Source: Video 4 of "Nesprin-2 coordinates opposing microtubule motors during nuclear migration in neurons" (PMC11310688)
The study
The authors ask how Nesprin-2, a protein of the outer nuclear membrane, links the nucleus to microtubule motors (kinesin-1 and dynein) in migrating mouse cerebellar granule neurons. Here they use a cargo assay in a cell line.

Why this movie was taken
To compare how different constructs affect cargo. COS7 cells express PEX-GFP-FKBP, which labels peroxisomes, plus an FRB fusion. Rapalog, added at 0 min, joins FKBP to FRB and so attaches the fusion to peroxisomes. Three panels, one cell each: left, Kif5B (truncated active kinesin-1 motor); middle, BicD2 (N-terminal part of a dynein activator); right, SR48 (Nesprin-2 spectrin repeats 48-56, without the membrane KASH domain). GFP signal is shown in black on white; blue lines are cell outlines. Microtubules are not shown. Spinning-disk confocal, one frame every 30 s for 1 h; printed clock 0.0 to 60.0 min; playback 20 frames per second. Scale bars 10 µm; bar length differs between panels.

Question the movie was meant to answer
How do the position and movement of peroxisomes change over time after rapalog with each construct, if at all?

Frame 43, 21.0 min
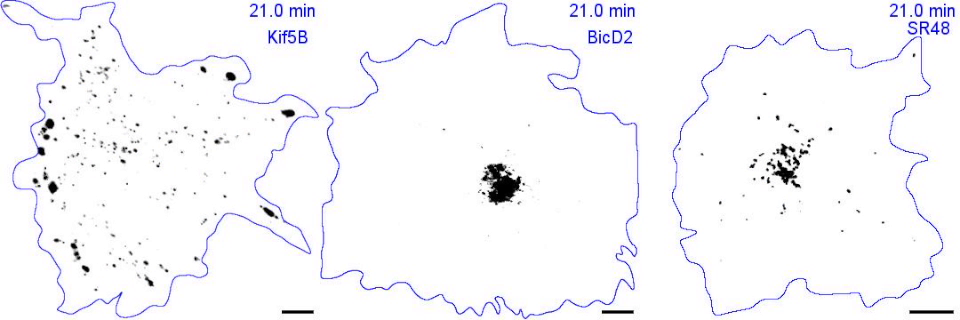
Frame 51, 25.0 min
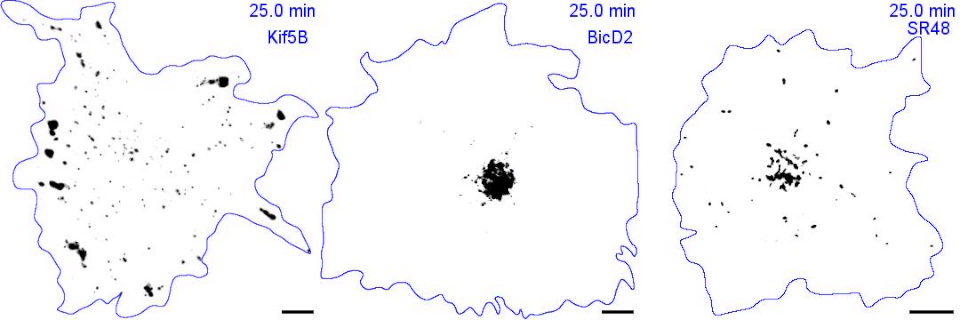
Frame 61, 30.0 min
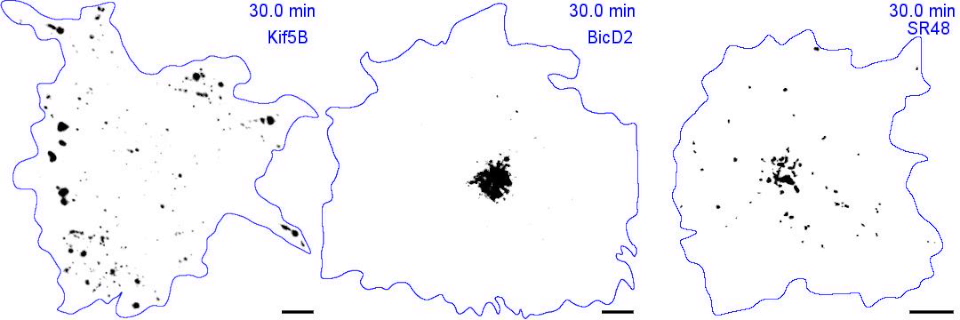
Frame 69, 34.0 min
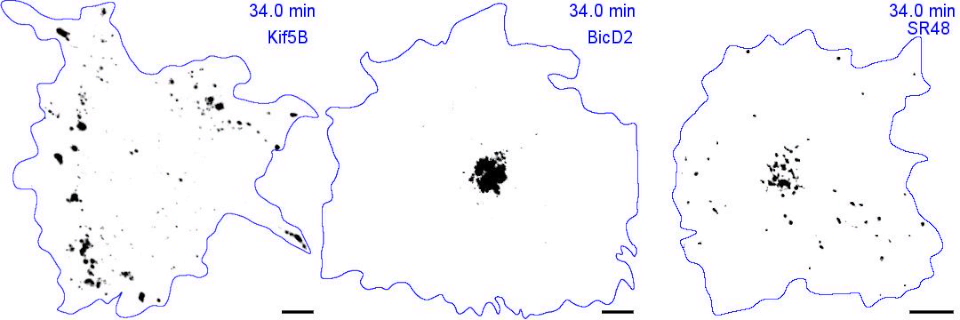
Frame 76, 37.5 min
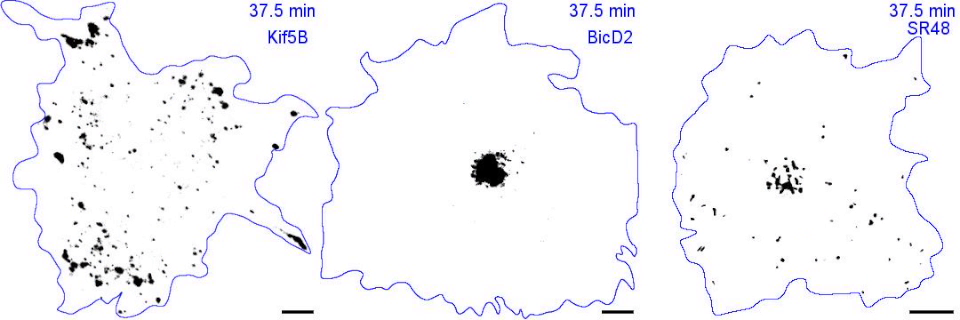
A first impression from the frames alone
The dynein-gathered mass drifts away, then returns almost to its 21-min position. The notes record a shift of about 6 µm from 21 to 37.5 min but no return. Against the fixed outline, the mass drifts back from about 45 min. By 60 min its centre lies, by eye, within about 1-2 µm of its 21-min position. Both the upper and lower borders move, so lopsided widening alone does not explain it. Minus-end cargo normally parks at the microtubule-organising centre, so the mass may report a slow excursion and recentring of the centrosome, or rocking of the nucleus and centrosome. A more speculative cause is feedback: a large dynein-coated load pulling on the array and displacing its own gathering point. Stage drift or whole-cell movement is the plain alternative, because the outline appears to be drawn once.

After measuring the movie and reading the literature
Dynein-gathered peroxisome clump wanders, then comes partly back
In one cell, the clump of peroxisomes gathered by dynein slid about 6 micrometres over 15 minutes and then came a bit more than halfway back; the microscope stage is an unlikely cause, and shifting of the cell's own interior is likely but untested.

The cause is untested: the movie shows neither nucleus, centrosome nor live cell edge. What follows is from 1 of 1 BicD2 COS7 cells.

When BicD2 is attached to peroxisomes, dynein carries them inward and they collect in one mass. From 21 min this mass slides up and left, reaching 6.0 µm at 36-41.5 min with all four borders shifted; two thresholds agree. The return is real but weaker than stated. The mass is still 5.5 µm away at 45 min, comes back to 4.3, goes out again to 5.0 at 53 min, and ends 2.3-2.6 µm from the reference. Vertically both borders come back. Horizontally the right border returns and the left hardly moves, so that part is widening; area grows 36% from 53 to 60 min and the display saturates. The chosen start matters too: the final position almost coincides with that at 25.5 min.

Stage drift is unlikely. None of 4 isolated specks shares the motion. The evidence is weakest after 53 min, where it rests on one speck that wobbles by up to 2.7 µm but shows almost no net shift from 55 to 60 min.

The movie's outline is not a valid reference frame: it is drawn once, while Figure 4A redraws this cell's edge at 0, 30 and 60 min. Between 30 and 60 min parts of the upper edge drop about 5-9 µm (by eye), comparable with the vertical return; the horizontal direction does not match.

The likeliest reading, at about 60%, is that the mass marks a microtubule convergence point that shifts with the cell body. Figure 4B places the signal near the microtubule-defined centre at 15 to 60 min, though re-marking of the centre is not stated. In 1 BicD2 neuron the mass tracks the soma, backward steps included, and a fixed neuron shows it at gamma-tubulin. Of 3 COS7 clusters measured without a BicD2 mass, 2 shift by 4-8 µm and 1 by only about 1.3 µm up to 24 min. Those clusters also redistribute, and the LEAA nuclear ring did not clearly move with its cluster. So this support is modest.

Feedback from a heavy dynein load is not excluded but has no specific support. It would need labelled centrosomes in cells with and without rapalog.

The paper shows this cell but, in the passages read, does not comment on the wandering. Centrosome centring and shifting with cell shape are known (PMC7348834). What is left is a one-cell example of probably ordinary behaviour, and a caution against reading motion from the drawn outline. Seen: displacement and partial return. Inferred: that the microtubule centre moved.

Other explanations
(a) Stage or field drift, about 5%. Against: 4 of 4 specks do not share the motion. For: only E covers the time after 53 min and it wobbles; specks outside the contour shift between figure panels, possibly in a neighbouring cell, unresolved.
(b) Rigid whole-cell migration, about 12%. For: contours change (Fig. 4A). Against: edges move by different amounts and directions.
(c) Reshaping, widening, saturation or focus change alone, about 15%, mainly for the last minutes. For: area nearly doubles from 37.5 to 60 min and the left border barely returns. Against: on the outward leg all four borders move and area changes little (70 to 75 µm2, 21 to 37.5 min); vertically, both borders return.
(d) Feedback: the dynein-coated load displaces its own microtubule array, about 5%. Not excluded and untested: no cell without rapalog or without dynein-binding cargo was compared for centre position. LEAA and SR48 clusters move without a BicD2 mass but can also bind dynein, so they do not refute it.
Remaining 3%: other. Nucleus-centrosome rocking is counted within the best explanation; at 0 min a peroxisome-free void, presumably the nucleus, lies up and left, the direction of the outward leg, but it cannot be followed.

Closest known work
Nearest paper opened besides the source: PMC7348834 (read in part), review of centrosome centring and shifting. Same: centrosome sits near the cell centroid, depends on shape and on dynein at cortex and vesicles, and can oscillate about the centre; nucleus and centrosome oscillate in glioma cells on lines. Differs: no rapalog cargo mass. It reports finding no experimental work on centrosome shift by vesicle-bound dynein, in a passage on immune synapse and cilium.
PMC11310688 (source, opened): same movie; dynein cargo parks at the centre; wandering not described in passages read.
Abstract only, not opened: PMC3698173 (cargo transport by dynein can centre embryonic centrosomes), PMC5552355 (dynein organelle transport and centrosome centration in C. elegans), PMC7759381 (asters and organelles co-move in frog egg extract).
What is left as new: only a 1-cell description of a cargo mass that goes out 6 µm and comes about 60% back.

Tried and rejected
Duplicated frames: the pairwise check in a check printed none. Stage drift: made unlikely by specks, weakest after 53 min. Automatic particle tracking mostly found compression noise along the fixed outline and was not used; specks were followed individually. Cumulative phase correlation of the mass shows an up-left excursion; it gives a near-complete vertical return but only a partial horizontal one, and it accumulates error. LEAA nuclear ring tracking was too sparse early on. The first Video 8 script failed and was rerun. Videos 6 and 9 not opened. Searches returned no report of a rapalog-gathered mass making such an excursion; abstracts and titles only. Correction to the first draft: the late area rise is 36% from 53 to 60 min.

